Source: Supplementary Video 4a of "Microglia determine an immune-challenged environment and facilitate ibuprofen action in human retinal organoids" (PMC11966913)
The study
The authors dissociate retinal organoids made from human induced pluripotent stem cells (line F49B7), plate them as flat cultures, add stem-cell-derived microglia-like cells, and test the effects of the viral mimic POLY(I:C) and of ibuprofen.

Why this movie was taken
It is the untreated control for calcium imaging in cultures with microglia-like cells; a companion movie shows cultures without them. Cells carry the calcium sensor GCaMP6s (brighter when calcium rises), delivered by AAV at week 17 from a ubiquitous promoter, so many retinal cell types can express it. Microglia precursors were added at week 18.5 and imaging was at week 20. One greyscale panel, apparently the GCaMP6s channel only; the red microglial label (tdTomato) does not appear to be shown. The methods give live imaging at 37 °C, 12.16 frames per second, 5 min per recording. A counter at top left runs from 0 to 3312; its unit is not given (probably frame number). Scale bar 10 µm.

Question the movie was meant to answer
Does the calcium signal of individual cells change over time in untreated culture, and if so in which cells, where and how often?

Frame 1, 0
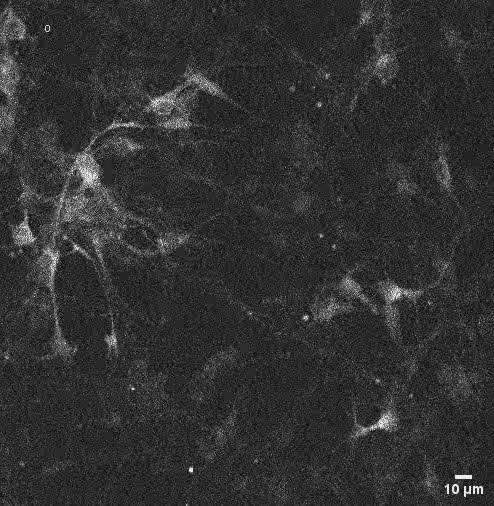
This culture is a flattened human retinal network: neurons (potentially photoreceptors and interneurons) and Müller glia from dissociated organoids have settled and regrown processes, with microglia-like cells added about ten days before imaging. GCaMP6s fluoresces more strongly when it binds cytosolic calcium. In neurons, calcium typically enters through voltage-gated channels or glutamate receptors; in glia, it more often comes from internal stores through IP3 signalling, producing slower rises. Pumps and exchangers then restore the resting level. Microglia can shift this balance through cytokines, purines and contact, so this untreated recording sets the baseline for spontaneous activity.

At the start, only a few sensor-expressing cells are bright, at uneven levels. In the largest group, a bright soma lies against a long curved process that may or may not be its own, and neighbouring cells extend processes over tens of micrometres, some ending in swellings. Smaller groups and isolated branched cells lie farther away. This shows that the cells have re-extended processes, but not that they form working synapses. Shape alone cannot separate neurons from glia here, and the microglia are not identifiable without their label. A single frame also cannot distinguish high calcium from high sensor expression, so the brightest cells are not necessarily active; only change against each cell's own baseline will tell.

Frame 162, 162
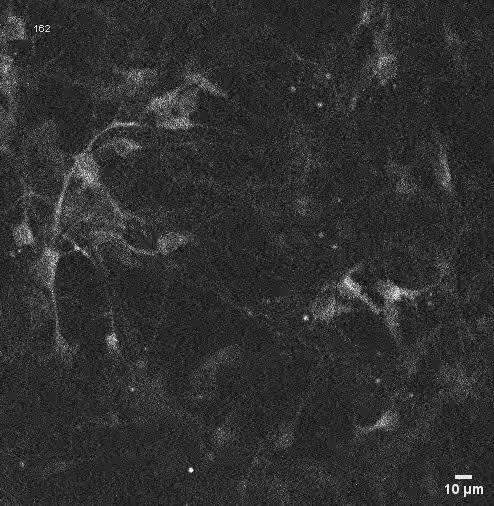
Individual cells are raising and clearing calcium on their own schedules. The clearest is the isolated branched cell nearest the scale bar: already bright at the start, it fades by about count 78, flares again from 90 to 102 together with a long fine process, then falls back by 162. Reversal in a cell that keeps its position argues for calcium, not sensor expression. If counts are frames, the rise took about 1 s and the fall a few seconds, which fits a burst of spikes opening voltage-gated channels, followed by extrusion, with GCaMP6s decay stretching the tail. A fast glial store release remains possible.

In the pair of neighbours above it, the adjoining cell, which has a long curved side process, brightens by 24 and stays raised through several small peaks, while its partner rises later, at about 72, peaks near 108 and slowly declines. In the upper group, one cell's two processes flash near 36 and 120. The largest group's main soma already cycles, peaking at 30, 66 and 114, 3–4 s apart, then clears by 162. These staggered peaks suggest local activity, not a network-wide burst.

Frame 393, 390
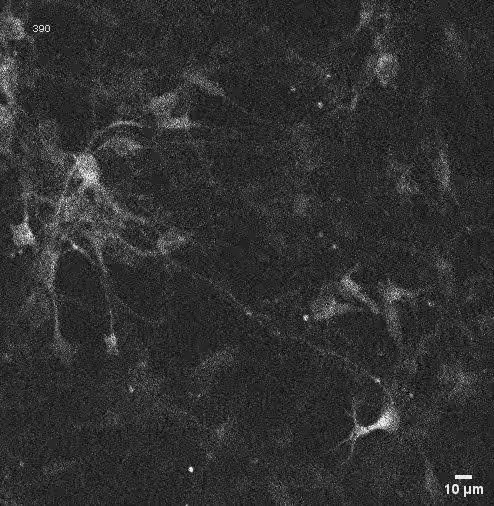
Cells that fired earlier are firing again, so their calcium signals repeat. The branched cell near the scale bar stays near baseline through 354, then lights up from about 366 along its soma, branches and a beaded process about 150 µm long reaching the largest group's edge. Its last rise was at 90, roughly 23 s earlier if counts are frames. A rise within about 1 s spanning soma and distant process fits spikes invading an axon and opening calcium channels, as in ganglion or spiking amacrine cells, though its identity is unproven.

In the upper group, one cell and its two long processes flash again at 186 and 306. The largest group's main soma and its fan of fine processes cycle faster, rising near 186, 252, 318 and 390, and a bright neighbour beside the upper-group cell rises within about 1 s of each. The thick curved process stays nearly constant through these swings, so it probably belongs to another cell. In the pair, the adjoining cell keeps re-firing with its side process until about 340, then clears by 390. Peaks remain staggered between groups.

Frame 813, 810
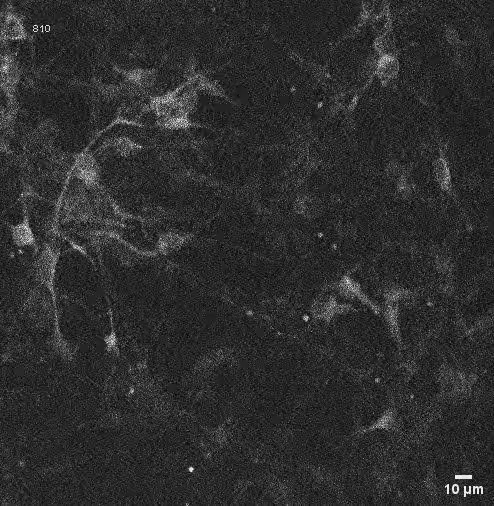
Repeated calcium transients are now the rule for the most active cells, each at its own pace. The branched cell near the scale bar fires at 480, 594 and 714, following its 366 burst in regular steps of 9–10 s if counts are frames, and its long beaded process lights up and fades with the soma. By 810 it is faint again. Such cycling fits spike bursts separated by calcium clearance, driven by intrinsic excitability or synaptic input; these images cannot say which.

The upper-group cell and its two long processes flash about every 6 s (396, 468, 540, 606), pause, then flash at 750. The largest group's main soma and fan are faster still, rising every 3–4 s (432, 480, 522, 570, 618, 666, 714, 750) and dimming between. The pair's adjoining cell, back at baseline by about 450, fires only once, at 558. The curved process brightens slowly without following the soma's swings and runs past it toward a lower elongated cell, so it is probably not that soma's.

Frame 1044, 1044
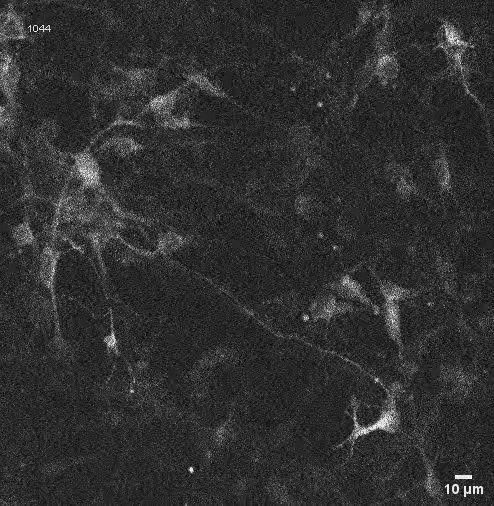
Calcium activity keeps cycling locally and now also involves a cell that had been silent. The branched cell near the scale bar fires at 834, clears over several seconds to near baseline at 1002, then fires again by 1038, about 17 s later if counts are frames. Soma, branches and thin process light up together, the process tracing about 150 µm to the largest group's edge. This fast rise and slower decay again fit a spike burst followed by calcium extrusion.

The upper-group cell with two long processes flashes at 840, 894 and 984, joining the branched cell only the first time, so a fixed link between them looks unlikely. In the pair, the adjoining cell, quiet for about 33 s, flashes with its side processes at 960. A cell in the far upper corner, undetectable through 972, lights its soma and process by about 990 and stays bright at 1044, so sensor-positive cells can stay invisible while resting. The largest group's main soma keeps cycling every few seconds, so being bright at both branched-cell peaks does not show synaptic drive.

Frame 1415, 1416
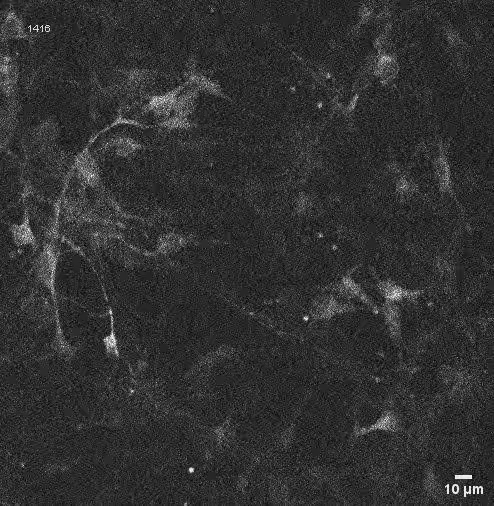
Calcium activity shifts between cells rather than sweeping the culture. The branched cell near the scale bar fires again at 1098, only 5 s after its last burst if counts are frames, then at 1236 and 1356, lighting its long process each time. The corner cell fades from about 1056 and is near baseline by about 1200; its rise, held for about 9 s above half-maximum, outlasts the branched cell's bursts.

In the pair, the adjoining cell now fires often, at 1092, 1194, 1290, 1338 and 1368, each time with its long curved process. The stalk below instead brightens once near 1044 and declines over some 20 s, so it may be another cell or a separate calcium compartment.

The largest group's main soma and fan rise every 3–4 s, reaching a low at 1416. The bright neighbour in the upper group rises with them at 1218, 1272, 1314 and 1362, so these two may be coupled. The curved process does not follow, supporting separate ownership. A small cell below brightens steadily, without discrete transients, as if its resting calcium were climbing.

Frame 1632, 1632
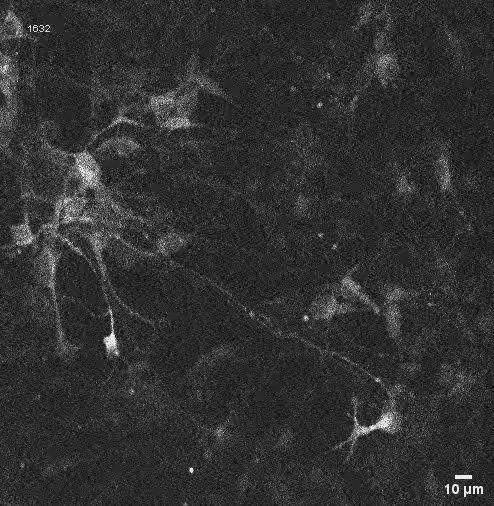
Two kinds of calcium change now run side by side: repeated bursts in many cells and a slow climb in one. The largest group's main soma and fan rise at 1434, 1482, 1524, 1560, 1590 and 1632, about every 3–4 s if counts are frames. Clearance is unfinished when the next rise begins, so the average level builds up; repeated spike bursts explain this better than one sustained entry. The patch over a rounded cell below the soma rises with every cycle, so it probably includes the soma's own fine processes. Meanwhile the curved process and the lower elongated cell dim slightly together, ignoring these swings.

The branched cell near the scale bar fires at 1452, nearly disappears by 1600 and fires again at 1620 along its whole beaded process, 14 s later. The upper-group cell and its two processes flash at 1434, 1500 and 1566, and the pair's adjoining cell at 1458 and 1518. None of these rhythms matches the main soma's. The small cell below keeps climbing, by about a quarter over this stretch, without falling back.

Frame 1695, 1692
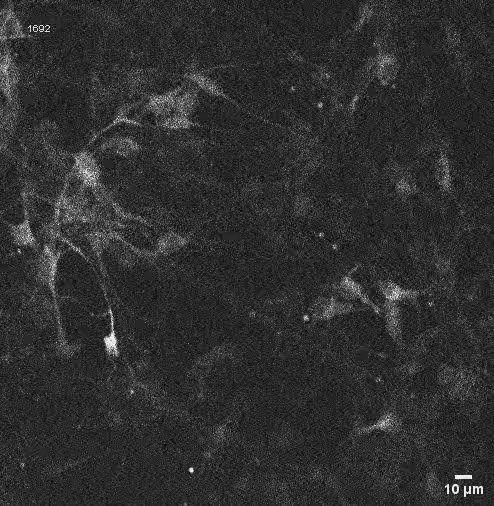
Calcium bursts now appear in three separate cells within about 3.5 s, if counts are frames. The branched cell near the scale bar clears the burst it began at 1620, the pair's adjoining cell fires at 1644 along its soma and side process, and the upper-group cell's two long processes light at about 1662. These lags of over a second are too long for one fast synaptic relay, and the order was different around 1434–1458, so overlapping independent rhythms are more likely.

In the branched cell, the thin process is nearly lost by 1674 while the soma still glows at 1692. Its signal halves in about 2 s against about 4 s in the soma. A thin process has more membrane per volume, so its pumps probably clear calcium faster, although its weaker signal also reaches noise sooner.

The largest group's main soma completes one more cycle, dipping near 1656, peaking again near 1670 and dimming by 1692, with its fan and the patch over the rounded cell below. The curved process does not follow these swings.

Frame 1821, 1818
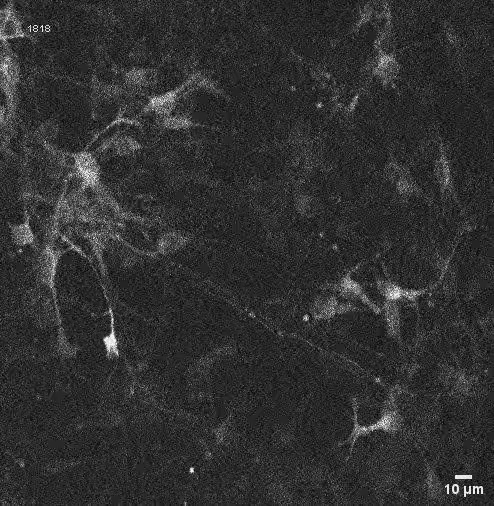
Calcium bursts in three cells briefly coincide, then part. The branched cell near the scale bar and the upper-group cell both light up at about 1716, and the pair's adjoining cell follows at 1728 with its long curved side process. The branched cell then clears and fires again at 1818, about 8 s later if counts are frames, a little shorter than its common 10 s spacing, with its long beaded process rejoining. The adjoining cell fires just before it, at 1812, while the upper-group cell stays dark and other cells in its group brighten instead.

The order within these overlaps reverses, so neither cell is driving the other. Since each repeats every 5–15 s, such coincidences are expected now and then by chance, though weak shared input cannot be excluded.

The largest group's main soma and fan rise at 1710, then miss beats and clear to a low near 1776 before recovering at 1788. The bright upper-group neighbour recovers in the same moment, strengthening the link between those two.

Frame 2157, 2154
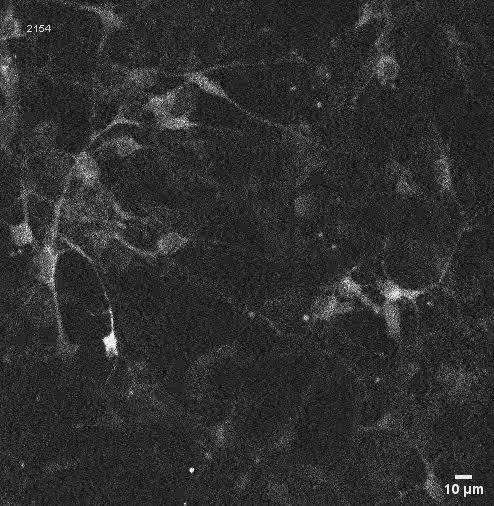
Bursting continues in every group, and the cells drift in and out of step. The branched cell near the scale bar fires again at 1908 and 2022, about 7 and 9 s after its preceding bursts if counts are frames, with its beaded process. It then fades almost completely by 2154, perhaps because drive fell or a calcium-activated potassium current built up.

The pair's adjoining cell fires about 2 s after each of these bursts, at 1932 and 2052, but also by itself at 1986 and 2148 with its curved side process. So the branched cell does not reliably trigger it.

The upper-group cell flashes along both processes at 1848, 1932, 1986, 2028, 2088 and 2154. The flashes near 2000 come so close together that its soma does not clear between them. The largest group's main soma and fan keep cycling until about 2100, then decline without a new rise through 2154. A cell at the upper edge, dark until about 2100, brightens over roughly 3 s to a steady high level by 2146.

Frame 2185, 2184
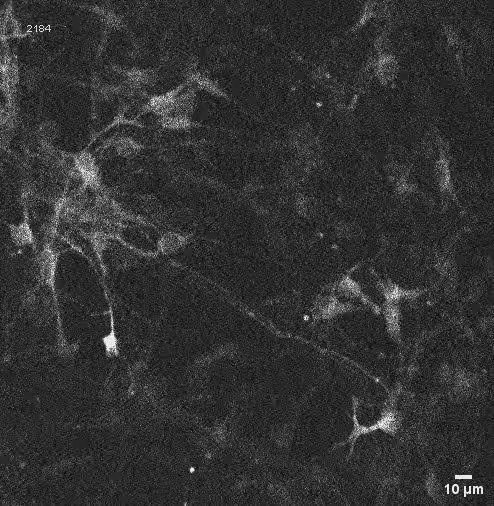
The branched cell near the scale bar ends its rest with another calcium burst, about 12 s after the last one if counts are frames. It is still faint at 2160, but by 2166 its soma, branches and most of a roughly 150 µm thin process are lit, and they stay bright to 2184. Spread over that distance in about 0.5 s implies at least 300 µm/s, whereas store-release waves in other cells usually travel at tens of µm/s. This strengthens the case for action potentials opening calcium channels along an axon.

The upper-group cell's latest brief flash, at 2154, now fades along its long processes. The pair's adjoining cell also clears its 2148 burst as the branched cell fires, so the two alternate here. The upper-edge cell begins to dim.

The largest group's main soma and fan end a pause of about 7 s, brightening from 2178 together with a thick branch running down toward the small bright cell. This follows the branched cell by about 1 s; given their many mismatches, that is probably chance.

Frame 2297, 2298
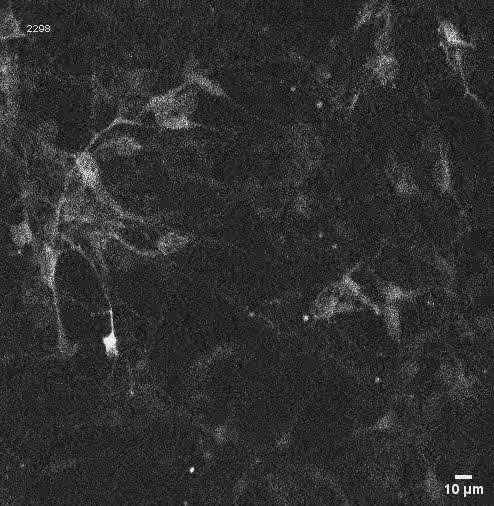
A cell that had been quiet for most of the recording re-enters a high-calcium state. What appears to be the far-corner cell is barely visible at 2184, lights its soma and thin process by 2202, and remains bright at 2298. It thus fires again about 100 s after its first event if counts are frames. Eight seconds of signal suggests continued calcium entry or repeated spiking, though a prolonged store release would also fit. The upper-edge cell, by contrast, clears to baseline by about 2240.

The branched cell near the scale bar clears its burst, losing most of its long process by 2220 while its soma fades gradually to 2298, again consistent with faster clearance or earlier loss into noise in thin processes. The pair's adjoining cell fires during that decline, at 2220 with its curved side process, so the two still alternate.

The upper-group cell's long processes flash at 2202 and 2274. The largest group's main soma rises at 2184 and 2250, each time with its fan and with the bright upper-group neighbour, so activity is local but shared within that pair.

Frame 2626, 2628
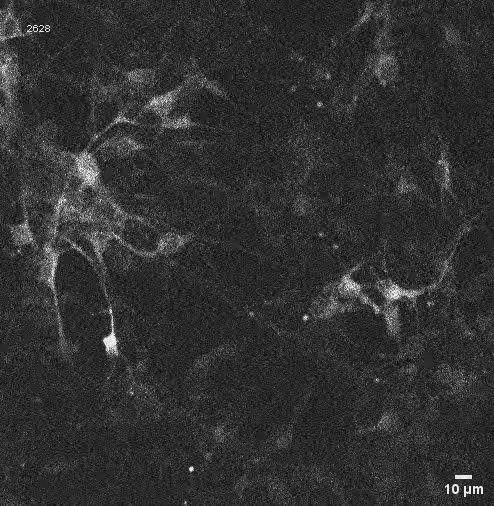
The branched cell near the scale bar slows its rhythm of calcium bursts. It fires at 2322 and 2490, about 14 s apart if counts are frames, and fades after each. Its long beaded process lights up both times, so the spike-burst interpretation still fits. The upper-group cell's two processes flash about every 5 s (2346, 2406, 2466, 2526), independently of those bursts. The largest group's main soma is faster still, and the bright upper-group neighbour rises with it at 2304, 2346, 2388, 2430, 2508 and 2544. The far-corner cell holds its high level until about 2370, some 14 s, then clears over many seconds.

In the pair, the adjoining cell fires at 2304, then rests for about 26 s before firing at 2622 along its curved side process. The far end of that path, with a fork, lights by itself from about 2450 to 2600 while the soma is quiet. Its fork and lower end differ from the line the adjoining cell follows when it fires, and a faint rounded body lies at the lower end, so a second cell's process probably runs alongside.

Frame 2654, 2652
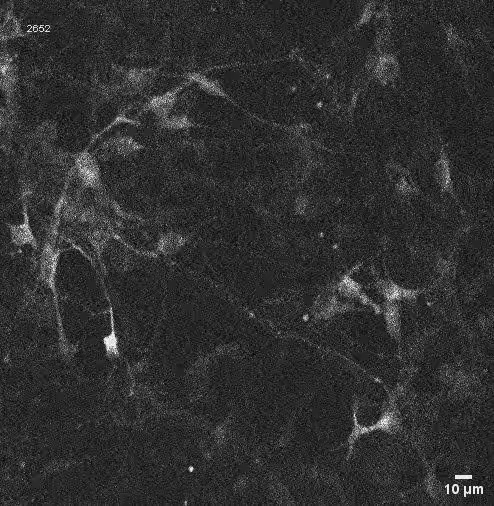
The branched cell near the scale bar and the upper-group cell now start calcium bursts almost together, while the pair's adjoining cell clears its own. In the branched cell, the forked branches show a first faint rise at 2640. By 2646 the soma, branches and roughly 150 µm of thin process are lit, about 13 s after the last burst if counts are frames. The branches may lead because input arrives there, or the thin process may simply emerge from noise later.

The upper-group cell's two long processes also appear between 2640 and 2652, so the onsets differ by no more than about a second. Both cells repeat every few seconds and have fired separately more often than together, so this match is no more than chance would supply and is not evidence for shared input.

The pair's adjoining cell loses its curved process before its soma dims, again fitting faster clearance or earlier loss into noise in thin processes. The largest group's main soma is between its own cycles and dims as these bursts begin, so it does not share them.

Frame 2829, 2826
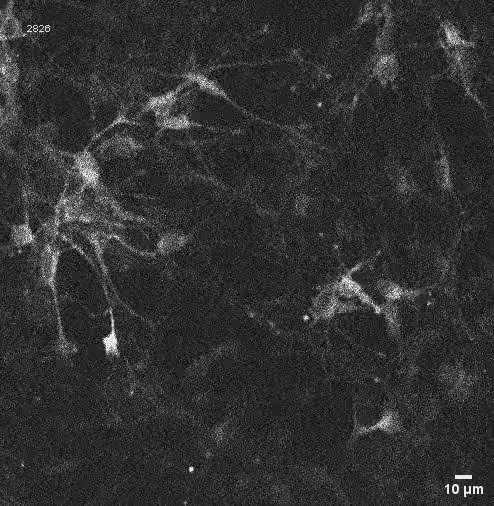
Calcium bursts keep cycling in individual cells, and the far-corner cell starts a third event. It is quiet through 2724, lights its soma and tapering process by 2748, dims partly near 2796 and surges again by 2826, about 45 s after its previous onset if counts are frames. Two surges in one event suggest renewed calcium entry or spiking, not a single slow release.

The branched cell near the scale bar clears by 2742, fires again at 2766 with its long process, about 10 s after its last onset, and loses most of that process by 2826. The upper-group cell misses this burst, flashing at 2718 and 2814 instead. The pair's adjoining cell fires at 2700 and 2796, both times with its curved side path; its neighbour then climbs slowly from about 2796, lighting its fine branches by 2826.

The largest group's main soma and fan keep their fast cycle, and the bright upper-group neighbour rises with them at 2712, 2754 and 2796. The fan spreads widely by 2826. The curved process and lower elongated cell hold steady meanwhile.

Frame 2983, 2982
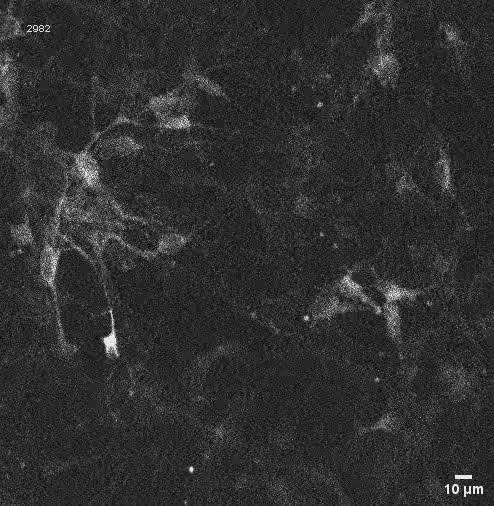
Cells across the culture clear their calcium at different times, so the network looks quieter by 2982 without having shut down together. The far-corner cell holds its third event through about 2880, then loses its process by about 2945 and most of its soma signal by 2982. It stayed above half-maximum for about 13 s if counts are frames, between its first (about 9 s) and second (about 18 s) events, so its duration is variable.

The branched cell near the scale bar fires at 2886, about 10 s after its last onset, and decays through 2982. The upper-group cell flashes along both processes at 2940, during that decay. The pair's adjoining cell fires at 2874 and 2940 with its curved side path, while its neighbour, highest near 2850, clears slowly by about 2980. That repeated match makes most of the path more likely the adjoining cell's own.

The largest group's main soma keeps cycling every 2–4 s. The curved process beside it loses about a fifth of its signal from 2915 to 2982 while the lower elongated cell stays constant, so these two may not be one cell after all.

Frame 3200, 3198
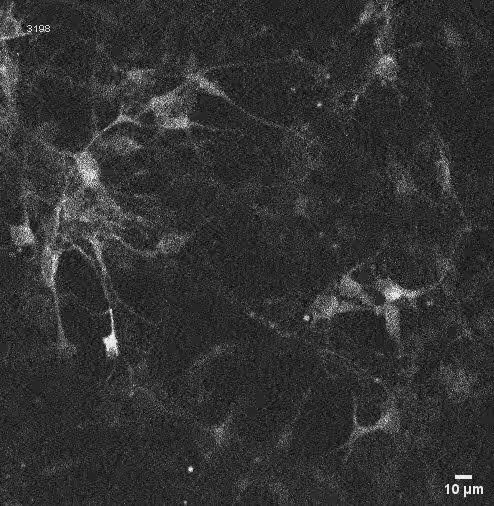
Three cells on separate schedules raise calcium within about 1.5 s of each other three times running. Around 3006 the upper-group cell's two processes, the pair's adjoining cell with its curved side path and the branched cell near the scale bar with its beaded process all light up. The branched cell fires again at 3084, about 6 s later if counts are frames, and the other two follow by 3102. From 3180 the adjoining and upper-group cells are active again, and the branched cell is just starting by 3198.

The order changes, with the branched cell last, then first, then last, so none of them drives the others. A brief shared drive is possible, but the adjoining cell also fires alone at 3036 and 3150, and cells repeating every 5–10 s will align at times by chance.

The largest group's main soma follows none of these bursts, cycling on its own at 2994, 3072, 3120 and 3168. A small cell beside its lower elongated neighbour brightens from about 3168, one of its own regular rises, as do cells in the upper group from 3162. The curved process slowly recovers.

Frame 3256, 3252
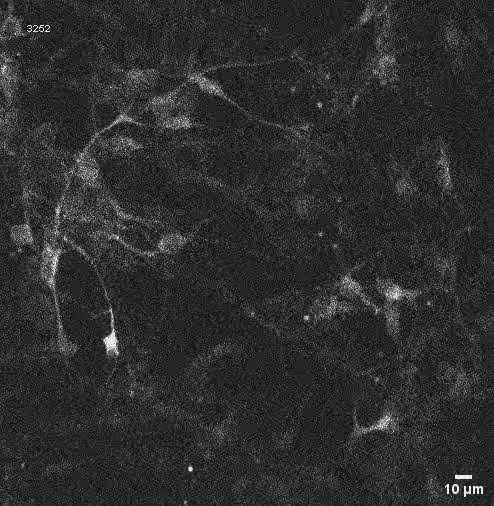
The three cells that were active together separate again as each clears calcium on its own schedule. The branched cell near the scale bar completes the rise of a new burst by 3204, with its long beaded process lit until about 3228. That process is nearly lost by 3252 while the soma still glows. The upper-group cell's two processes fade early in this burst, then light up again at 3234, roughly 2.5 s behind if counts are frames. The pair's adjoining cell loses most of its curved side path by 3252. A common input, if there is one, therefore does not set the timing of each burst.

In the largest group, the main soma breaks its fast cycle and declines gradually over more than 4 s with much of its fan, including a thick branch running toward the small bright cell below. That cell stays bright, and a thinner arched process persists beside the vanished branch, so it is probably that cell's own. The curved process and lower elongated cell also stay lit, so neither belongs to that soma.

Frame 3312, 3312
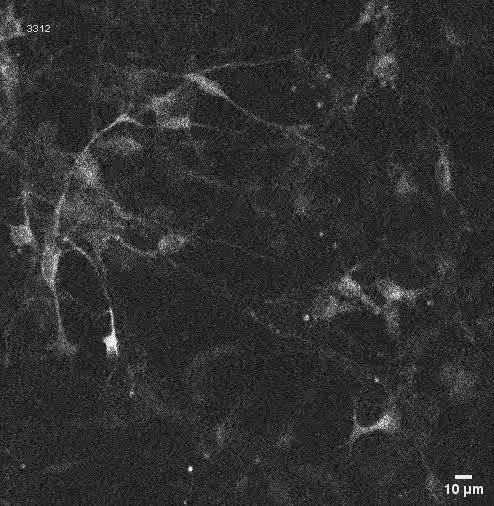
Calcium rises appear in one cell after another within about 2 s, if counts are frames, so the recording ends with the culture still active. The largest group's main soma recovers first, by 3282, after a pause of about 7 s, with the branch toward the small bright cell reappearing. The pair's adjoining cell brightens weakly with its side path at about 3285. The branched cell near the scale bar, at its minimum just before, fires by 3294 along its long beaded process, about 7 s after its last onset. The upper-group cell's two processes, faded since 3264, return from 3300 and are clear at 3312, when the branched cell's process is already fading. This order was not consistent earlier, so chance overlap of independent rhythms fits best.

Over the recording, untreated cells showed repeated, mostly local transients: every 5–23 s (typically 10) in the branched cell, about 6 s in the upper-group cell and about 4 s in the largest group's main soma, with rare, longer events in the far-corner cell. With microglia unseen, their contribution cannot be judged here.

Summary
This flattened human retinal culture runs on local, repeating calcium signals. Calcium enters the cytosol, probably through voltage-gated channels during spike bursts, and is then pumped out. In companion movies titled TTX and EGTA, transients seen in the first part are absent after a mid-movie switch, which fits spikes and outside calcium as the source. If counts are frames (12.16 per second), the recording lasts about 272 s. The branched cell near the scale bar fires 26 times, lighting its soma and long beaded process together (366, 1038, 2166, 2646, 3294). The upper-group cell flashes about every 6 s. The largest group's main soma and fan cycle fastest, about every 4 s, with a few pauses of 6–7 s (2100–2184, 3198–3282). The far-corner cell, undetectable at first, has three long events starting near 984, 2196 and 2742. The branched, upper-group and adjoining cells coincide no more than chance predicts, whereas one upper-group neighbour rises with the main soma. Cells keep their positions, and activity continues to 3312.

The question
Largely answered for this field. Calcium clearly changes in individual untreated cells, in somata and processes in every main group, without a culture-wide wave. The branched cell fires every 5–23 s, typically 10 s. Typical intervals are about 6 s for the upper-group cell, 4 s for the main soma and 7 s for the pair's adjoining cell, which also rests for up to 33 s. The far-corner cell's events start about 100 and 45 s apart and last about 9, 18 and 13 s at half-maximum. Cell types are not identified. In the companion field without microglia, the clearly bursting cells mostly repeated every 11–21 s, slower than most cells here, but one field each cannot show a microglial effect.

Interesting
First, about 150 µm of the branched cell's beaded process rises within the same 0.5 s as its branches, implying at least 300 µm/s, and it clears in about half the soma's time. This suggests an axon carrying spikes; I am moderately confident. Patch recording, tetrodotoxin on this cell and staining for RBPMS or ankyrin-G would test it.

Second, the small cell below the largest group doubles its signal between about 900 and 1900 and stays high, without transients. Bright debris elsewhere stays equally sharp, so a general focus shift is unlikely, though a local one is possible. It may be accumulating calcium through sustained depolarisation or stress; confidence is moderate. A ratiometric sensor, z-stacks and a death dye would help, with the tdTomato channel showing whether microglia touch it.

Third, an upper-group neighbour rises within 0.5 s of the main soma in 37 of 59 cycles, against about 16 expected by chance, and cells at the nearby field edge do the same. They may share input or be linked by synapses or gap junctions, or fine overlapping processes may add to the match; confidence is moderate. Glutamate-receptor and gap-junction blockers, with paired recording, would separate these.

